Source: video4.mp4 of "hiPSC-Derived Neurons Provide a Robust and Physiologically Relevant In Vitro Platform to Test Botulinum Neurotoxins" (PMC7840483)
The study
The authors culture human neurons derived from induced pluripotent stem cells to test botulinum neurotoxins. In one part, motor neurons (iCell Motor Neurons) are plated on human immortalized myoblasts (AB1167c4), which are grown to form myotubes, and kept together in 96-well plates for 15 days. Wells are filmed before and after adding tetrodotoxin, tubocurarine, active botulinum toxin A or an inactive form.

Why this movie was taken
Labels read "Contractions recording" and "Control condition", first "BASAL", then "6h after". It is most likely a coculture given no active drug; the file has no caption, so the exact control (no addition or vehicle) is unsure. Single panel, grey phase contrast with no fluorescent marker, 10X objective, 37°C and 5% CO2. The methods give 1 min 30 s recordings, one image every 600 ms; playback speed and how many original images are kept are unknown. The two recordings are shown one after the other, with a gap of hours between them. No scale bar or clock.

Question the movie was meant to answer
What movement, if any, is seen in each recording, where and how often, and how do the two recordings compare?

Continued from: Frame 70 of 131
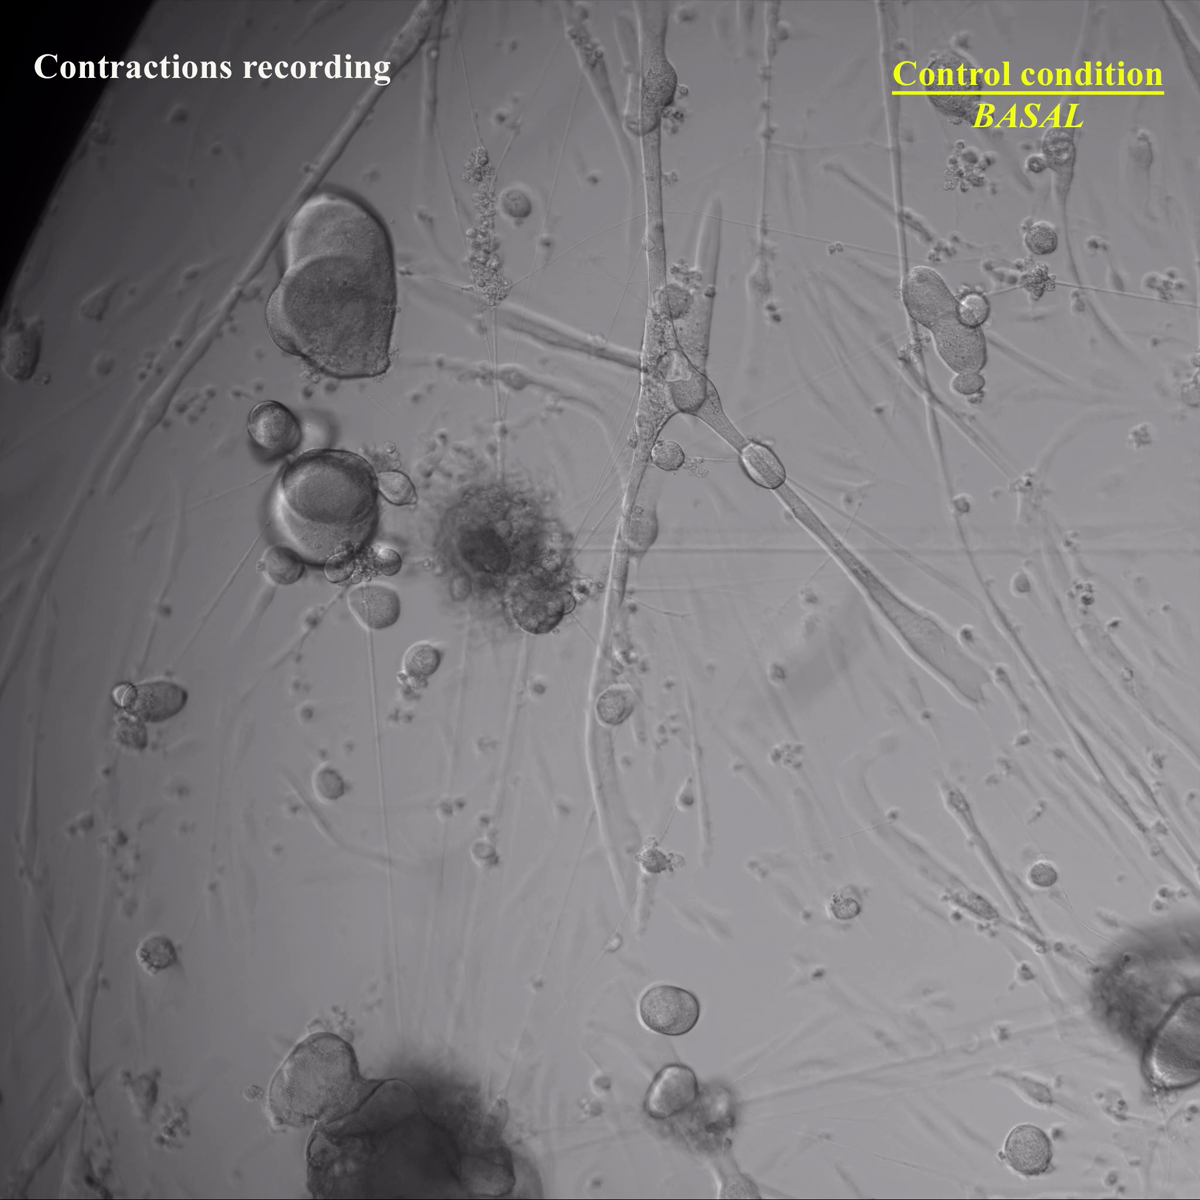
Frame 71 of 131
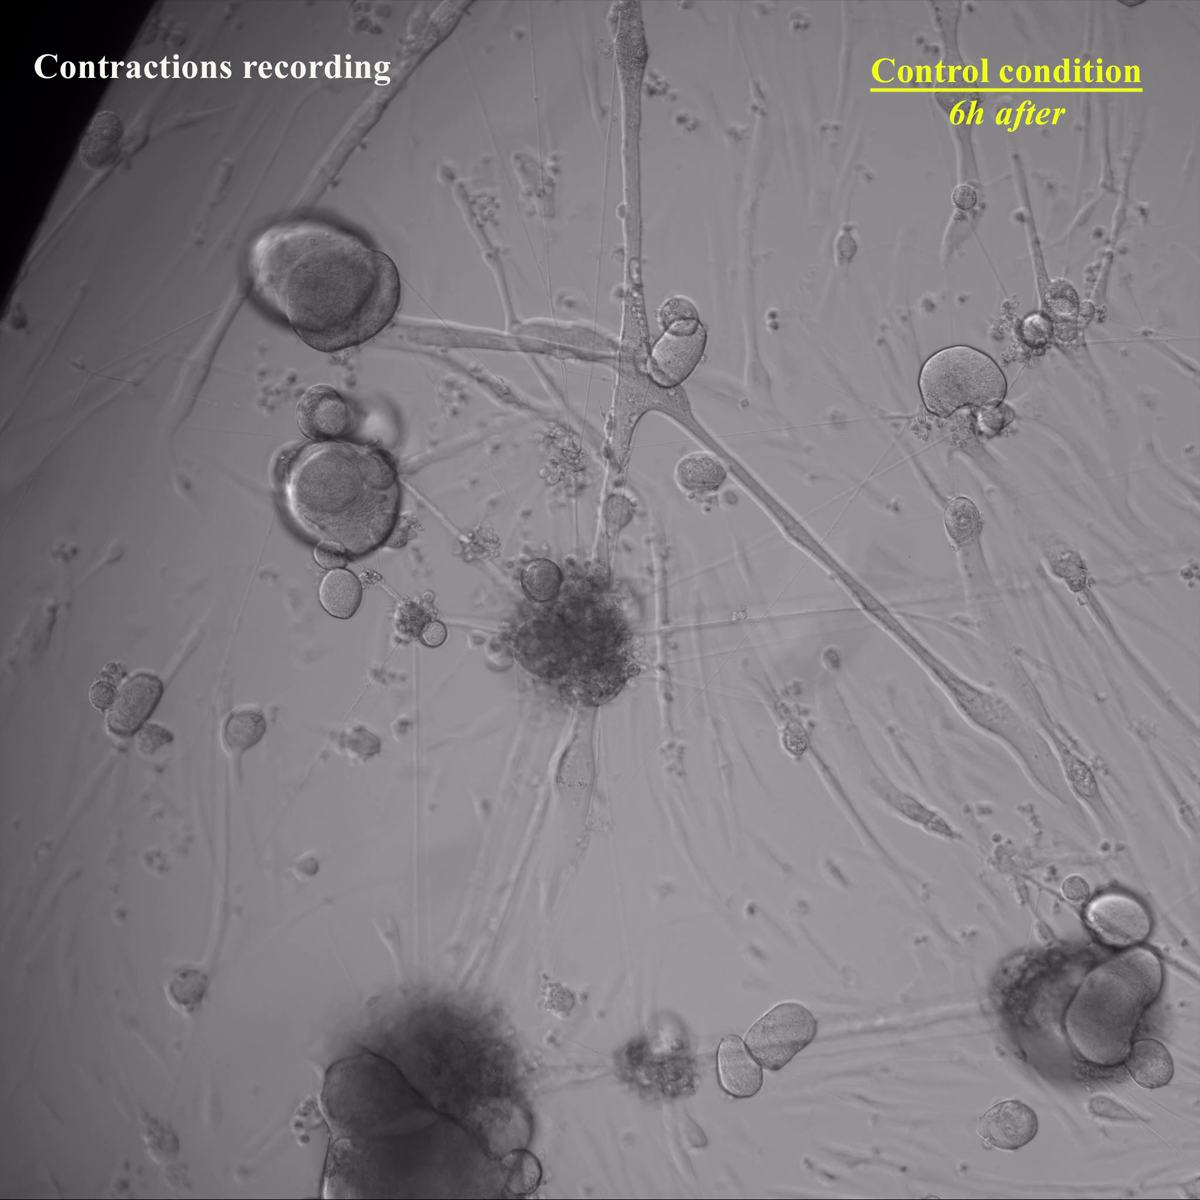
The coculture has remodelled during the unfilmed hours between recordings, so this jump is not a contraction. The field is the same: the branched myotube still has its central junction, with the large rounded bodies and granular clumps around it. Its flared-tip arm is now slimmer and roughly a quarter longer, and the oval swelling that made the baseline twitches easy to see is no longer there. Adhesion turnover and repeated or sustained tension could draw out the arm, while the swelling may have flattened, moved or detached. A pair of rounded cells now rests against the junction.

The central granular clump looks more compact and lies over the lower arm, the side toward which the junction was pulled at baseline, so that arm is partly hidden. Cords running from the clump toward the one below are clearer, perhaps bundled neurites under tension, though slight refocusing could contribute. The clump near the flared tip also lies closer in.

The baseline layout can no longer serve as the resting reference, so this frame provides a new one, and by itself it says nothing about twitching at 6 h. The surviving myotube network at least keeps contraction possible.

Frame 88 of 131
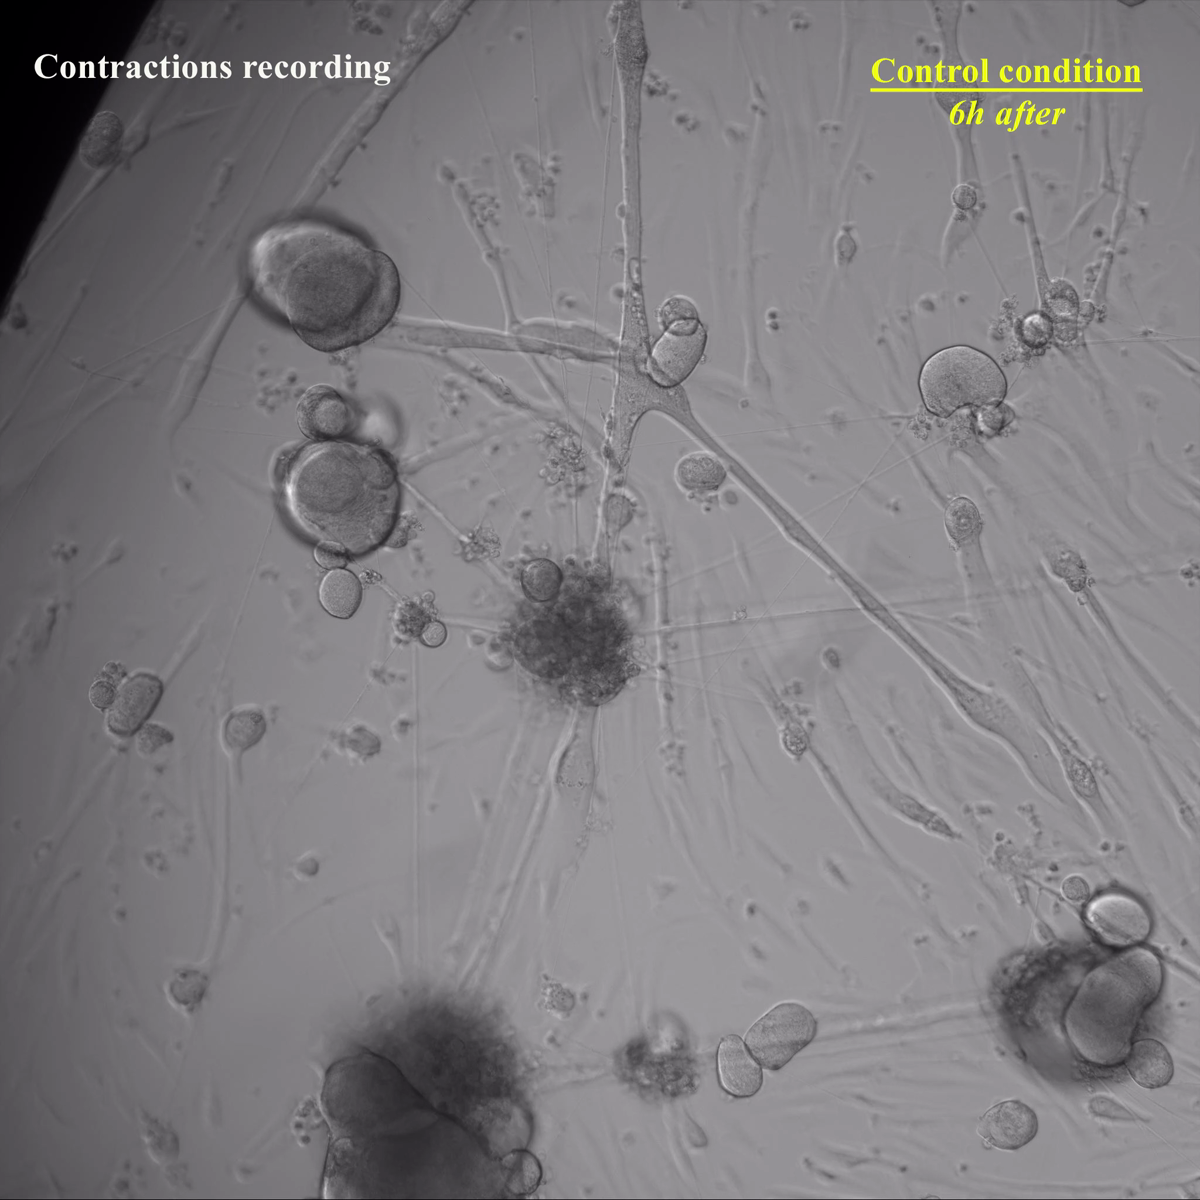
The branched myotube is contracting at 6 h, with two clear twitches already in this first stretch, at frames 76 and 81, and much weaker movements near frames 79 and 84. The most mobile part is now the long arm running from the junction away from the central clump. Its granular bulge and shaft jump sideways by roughly a tenth of the arm's width and are back in the next frame, the abrupt rise and recoil expected of a calcium-triggered twitch.

The pull runs the other way from baseline. The junction and the paired rounded cells beside it are drawn toward this mobile arm, away from the lower arm, and the slimmed flared-tip arm, the lower arm and even the central clump are tugged slightly along. This arm, or tissue attached to its far end, is therefore the likely main source of force. Remodelling may have shifted where the cell generates most tension, or slackened one arm while tightening another.

The cells elsewhere hold still, so stage movement does not explain it. Excitation, whether from nerve or from the muscle itself, still reaches contractile machinery in this coculture after the gap, and the surviving cell has kept its ability to shorten and relax.

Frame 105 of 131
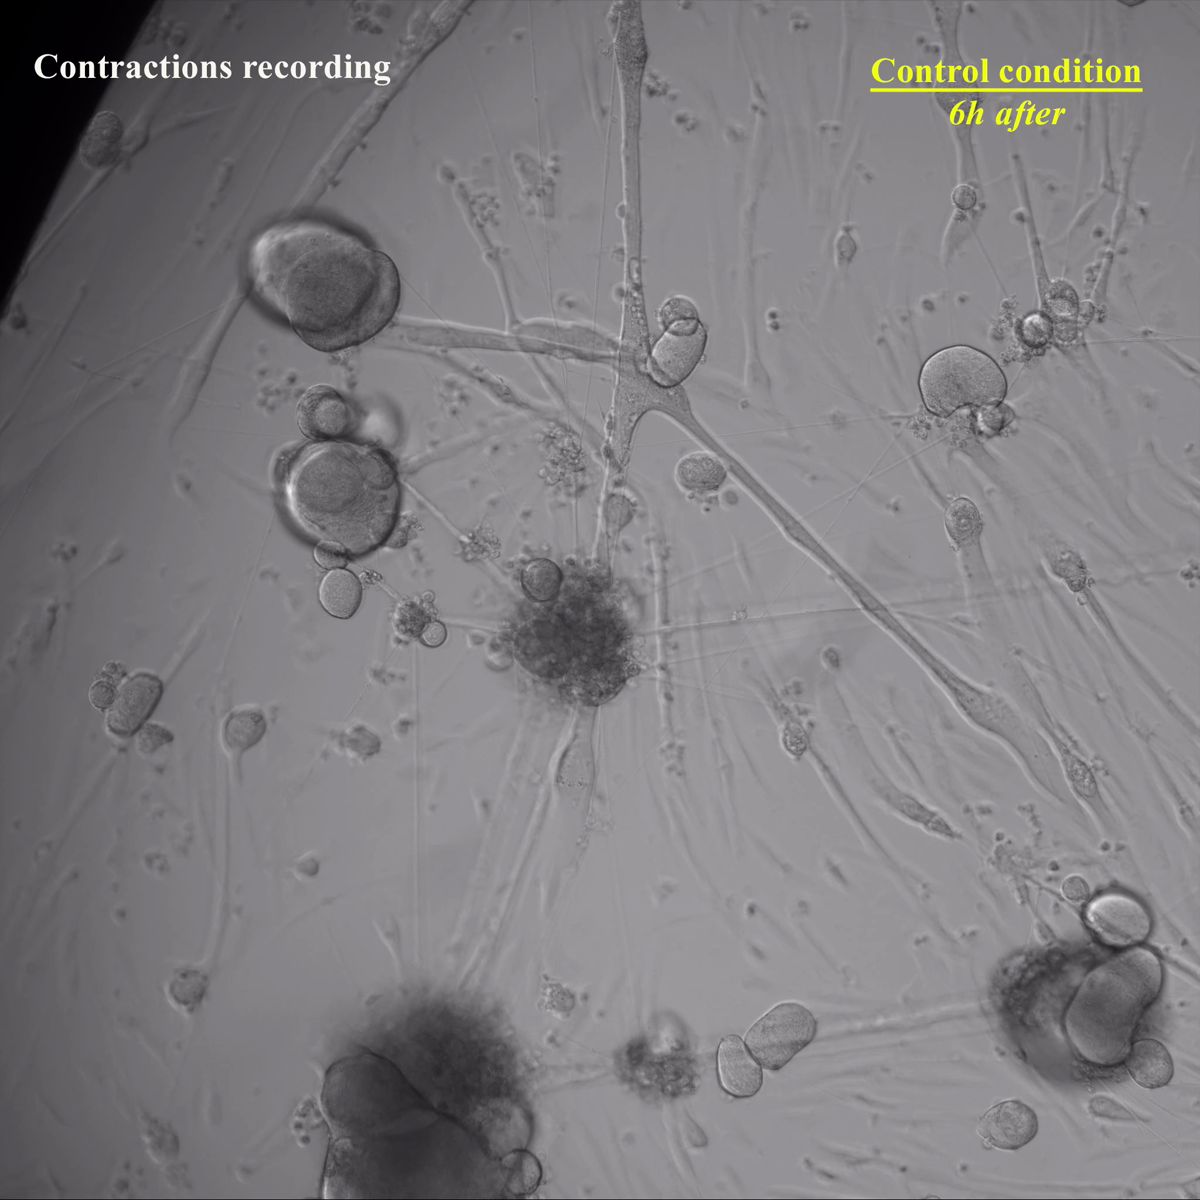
The branched myotube pauses and then resumes twitching. After frame 84 it is essentially still for about ten frames. A weak pull at frame 94 is followed by clear twitches at frames 96 and 103, both relaxing by the next frame.

The pattern is the same as at frame 81: the long arm beyond the junction jumps sideways, its bulge moving furthest, and the junction and the paired rounded cells resting on it are drawn toward that arm by a smaller distance. The central clump, the lower arm and the flared-tip arm follow slightly. Repeating the same geometry argues for one contractile source acting through a connected tissue, with the softer, loosely held cells carried passively.

The twitch at frame 103 is about as large as the one at frame 81, so there is no sign of fatigue or failing excitation–contraction coupling. The long pause resembles the pauses at baseline and could reflect motor neurons firing in bursts, intermittent transmission or sporadic muscle excitability. The myotube near the well edge, which twitched at baseline, shows no clear movement so far.

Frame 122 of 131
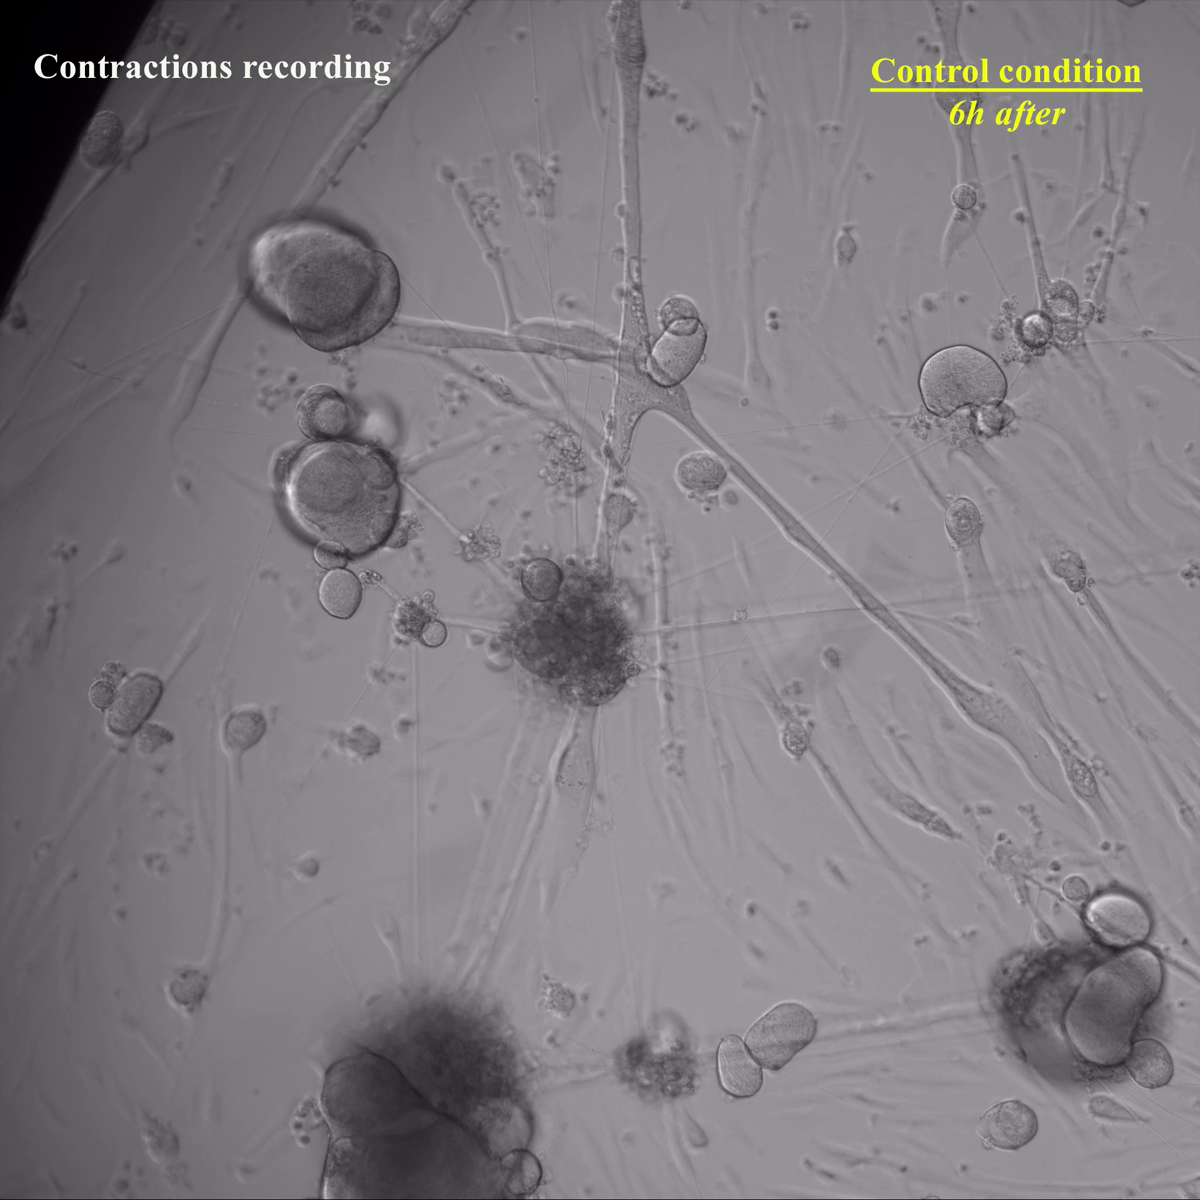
The branched myotube now twitches repeatedly, with clear contractions at frames 106, 113 and 118, a weak one at frame 109, and another pull building at frame 122. The arm beyond the junction again jumps sideways each time, and the junction and paired rounded cells are drawn toward it before everything recoils.

The pulls vary in strength. Frames 113 and 118 are nearly as large as frame 103, while frame 106 moves the arm only a little more than half as far. Some twitches also start with a small shift one frame earlier, as at frames 117 and 122, so tension sometimes builds over two images rather than appearing at once. Uneven input from several motor axons, partial relaxation between activations or the moment of sampling could each grade them; these images are too sparse to tell.

The intervals have shortened from the long pause before frame 94 to about three to seven frames, comparable with the cluster at baseline. The cell is therefore in another active phase, and nothing here suggests that activity is lost over the hours between recordings. If this is an untreated control, such persistent twitching is what a drug effect would have to be judged against.

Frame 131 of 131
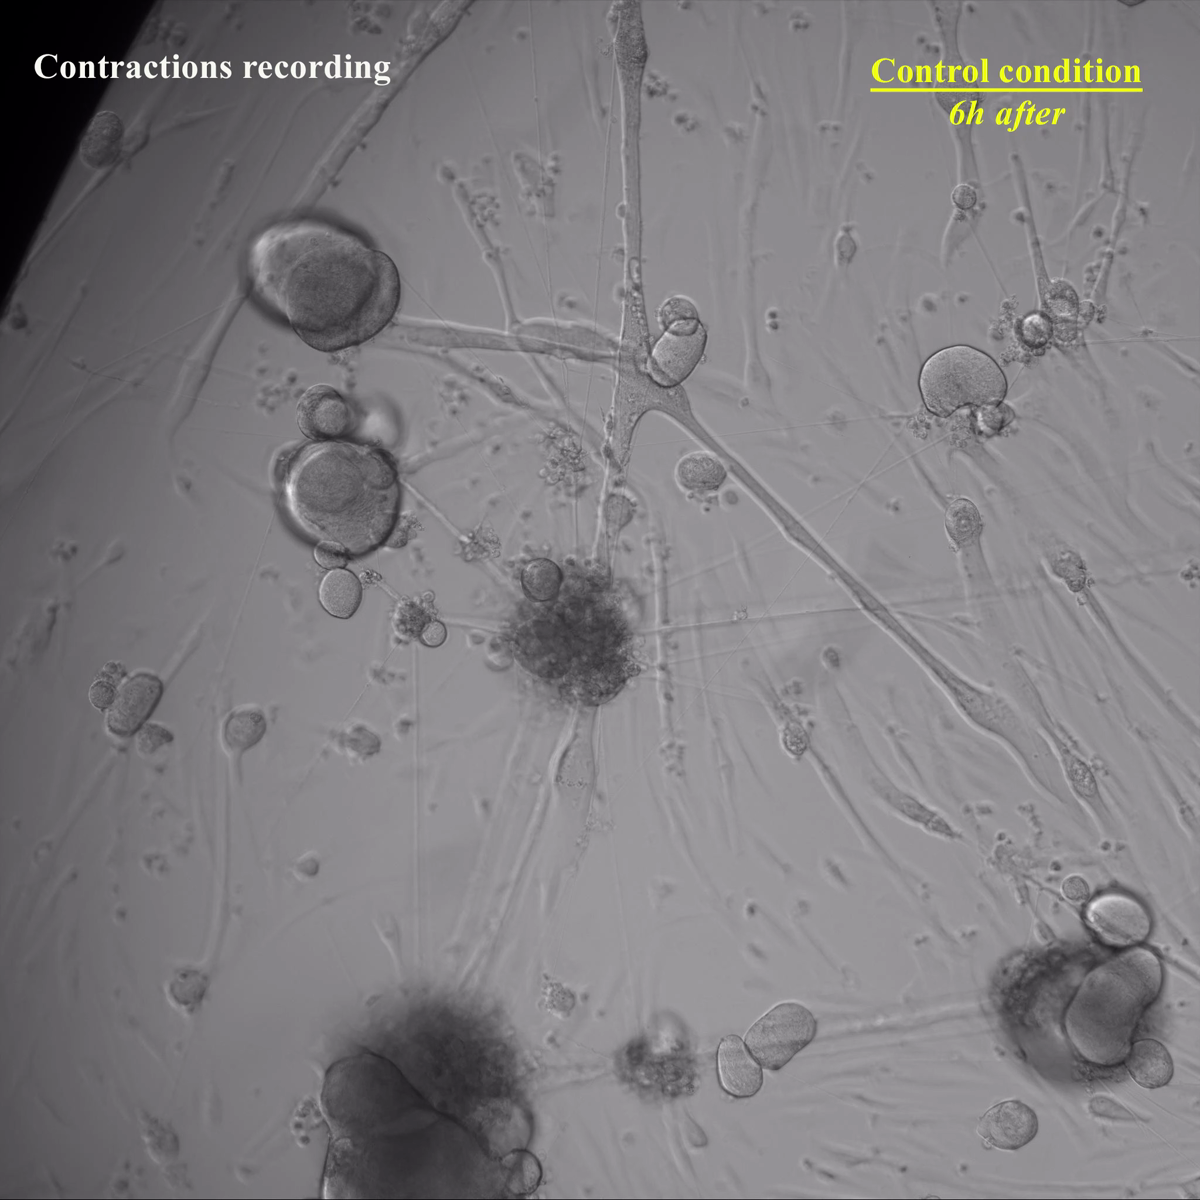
The branched myotube keeps twitching to the end, with contractions peaking at frames 123 and 128, and is at rest in the final frames. The same arm jumps sideways and the junction and paired rounded cells are drawn toward it, then recoil. The last four clear twitches, from frame 113 on, come about five frames apart, closer to a steady rhythm than anything at baseline, although four events are few.

The 6 h recording therefore holds nine clear twitches in 61 frames, against seven pulls by this cell in 70 baseline frames. Activity persists and is, if anything, slightly more frequent. The junction moves by a similar or slightly smaller distance than before, but in the opposite direction, and the most mobile segment has changed from the swelling on the flared-tip arm to the arm beyond the junction. The myotube near the well edge, active at baseline, shows no clear twitch.

The cell has thus remodelled its shape and the balance of its tension while still being excited and still able to contract. Whether motor neurons pace it cannot be seen here; tubocurarine or tetrodotoxin on this same cell, with calcium imaging, would test that.

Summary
This coculture rebuilds the motor unit: a motor-neuron spike should release acetylcholine through SNARE-driven vesicle fusion, depolarize the myotube through nicotinic receptors, raise calcium and drive actomyosin shortening. A twitch is an indirect sign of transmission, because some cultured myotubes fire on their own.

At baseline (frames 1–70), a branched myotube pulled seven times: strongly at frames 18, 39, 46 and 52, more weakly at 14–17, 32–34 and 42–43. Its junction was drawn toward the lower arm, the swelling on the flared-tip arm jumped sideways by about a tenth of its width, and the flared tip stayed anchored. Strong twitches relaxed almost fully within one to three frames. A second myotube near the well edge twitched at frames 7 and 14–15, and faintly at 64–65.

In the unfilmed hours before frame 71, the flared-tip arm became longer and slimmer, its swelling disappeared and the central granular clump came to lie over the lower arm. From frames 71 to 131 the branched myotube kept contracting, with nine clear twitches (76, 81, 96, 103, 106, 113, 118, 123, 128) and weaker ones such as 94 and 109.

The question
Movement is seen in both recordings. It is local, brief and reversible, centred on one branched myotube, with seven pulls in 70 baseline frames and nine clear twitches in 61 frames at 6 h. Timing was clustered and irregular at baseline; at 6 h a long pause was followed by more regular twitches, about five frames apart at the end. Activity is therefore maintained, and perhaps slightly more frequent. What changes is where it shows: the junction is pulled toward the lower arm at baseline and toward the opposite arm at 6 h. The edge myotube moved only at baseline.

Playback rate is unknown, so frame counts cannot be turned into a rate per second, and brief twitches may fall between images. One field cannot establish an increase. The movie also cannot show that neurons drive the twitches, but other evidence makes it likely: the study's recording of myotubes alone shows no comparable movement, and in a similar coculture using the same myoblast line, myotubes alone did not contract and tetrodotoxin or tubocurarine stopped the contractions (PMC8647380).

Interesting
First, the reversed pull on the junction suggests that the dominant source of tension moved from one side of the branched cell to the other. Local innervation may have changed, or the remodelled arms may simply pass on force differently. Confidence is high for the reversal, low for the cause. Calcium imaging along each arm, with labelled acetylcholine-receptor clusters and axons, would decide.

Second, the two myotubes began pulling in the same frame at 14, yet at other times acted separately. A shared motor-neuron burst, a mechanical link or chance could explain one coincidence. Longer, faster recordings before and after tubocurarine would test it.

Third, the central clump lies over the lower arm at 6 h, with clearer cords running toward the clump below. If these are neuronal aggregates joined by neurites, tension may be drawing them together and changing which myotubes they contact. The shift is fairly sure; the identity is not. Continuous imaging with neuronal tubulin labelling and laser cutting of cords would test it.

